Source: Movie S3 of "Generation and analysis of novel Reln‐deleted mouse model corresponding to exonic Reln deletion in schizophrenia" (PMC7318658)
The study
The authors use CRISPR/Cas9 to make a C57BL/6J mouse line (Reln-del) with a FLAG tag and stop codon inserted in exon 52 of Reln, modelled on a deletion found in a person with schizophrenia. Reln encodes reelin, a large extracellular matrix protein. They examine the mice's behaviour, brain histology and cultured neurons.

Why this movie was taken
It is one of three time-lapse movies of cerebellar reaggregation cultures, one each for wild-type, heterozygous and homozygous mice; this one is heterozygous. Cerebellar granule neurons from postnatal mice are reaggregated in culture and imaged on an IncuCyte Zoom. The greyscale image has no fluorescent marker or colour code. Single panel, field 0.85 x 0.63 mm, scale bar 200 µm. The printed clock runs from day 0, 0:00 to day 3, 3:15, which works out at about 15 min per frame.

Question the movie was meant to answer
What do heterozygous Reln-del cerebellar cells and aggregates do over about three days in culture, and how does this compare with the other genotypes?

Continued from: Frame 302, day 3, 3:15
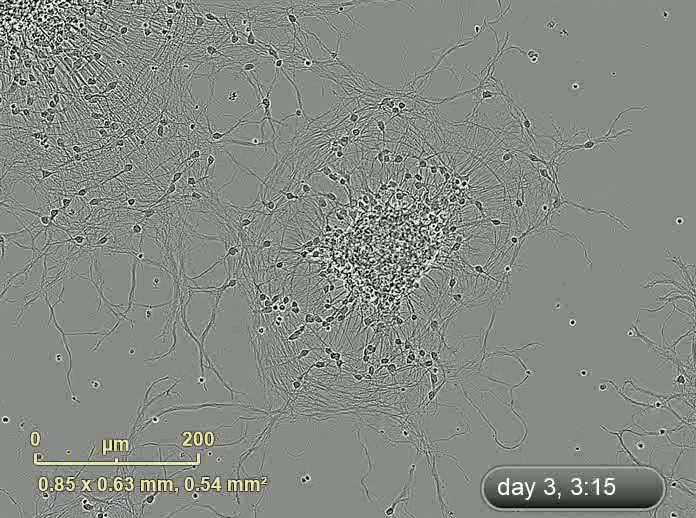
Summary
Postnatal cerebellar cells, probably mostly granule neurons, first cohere and then disperse along the neurites they build. From day 0, 0:00 to about 3:00 the lobed central aggregate compacts without enlarging its footprint, consistent with adhesion and cortical tension. Processes appear at about 4:00 to 5:00 and form a fringe by 12:00; from 18:15 more separate somata enter it, with neurites leading. Through day 1 the dense core shrinks while radial fibres and curved marginal bundles form, and by 22:45 elongated somata lie along those bundles. Growth cones probably pull neurites outward, while cytoskeletal motors move nuclei along them in steps. The larger aggregate does the same later. On day 2 the sheet edge nearly stops, but strands break out from about 2:15 and join the two aggregates by about 11:00. One neuron from the central aggregate crosses this bridge between about 14:30 and 19:00. By day 3, 3:15 strands form loops and carry cell bodies. Some somata still move at about 20 µm per hour, and one turns back, although the core hardly shrinks further.

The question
This movie answers the question partly. It shows clearly what these heterozygous cells do: cohesion (day 0, 0:00 to 3:00), neurite outgrowth (day 0, 12:00), dispersal with radial and tangential arrangements (day 1, 22:45), linking of aggregates and migration between them (day 2, 11:00 to 19:00) and continued individual stepping (day 3, 0:30 to 3:15). One intact Reln allele is therefore compatible with outgrowth and migration in this culture. It cannot show whether rate, direction or spacing differs with genotype. In the companion movies, a wild-type clump about 250 µm across also compacts, sends out a fringe by 12:00 and keeps a dense core, whereas the homozygous clumps are much smaller, mostly under 100 µm, and already scatter cells by 12:00. Size and genotype are therefore confounded, and replicates matched for size are needed, as the different timing of two aggregates in this field also suggests. Cell identity and reelin levels are not shown.

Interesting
First, the flank that was oblique at 12:00 stays notched to the end. Early aggregate shape, or tension in bridging neurites, may fix where outgrowth lags. The persistence is clear; the cause is a guess. Laser cutting the bridging bundle, or starting from moulded aggregates, would test it.

Second, the core nearly stops emptying during day 2 while some somata keep stepping, in both directions, and others sit in a belt beneath it. The remaining cells may be less motile, dying, glial, or held by adhesion. I am fairly sure of the stall, unsure why. Sparse nuclear labelling with neuronal, glial and death markers, then N-cadherin blockade, would separate these.

Third, the larger aggregate starts later, yet extends fastest on day 2. Size may delay attachment but later supply more axons or secreted cues. With two aggregates, partly out of view, confidence is low. Size-sorted aggregates of every genotype, with added reelin or conditioned medium, would test it.

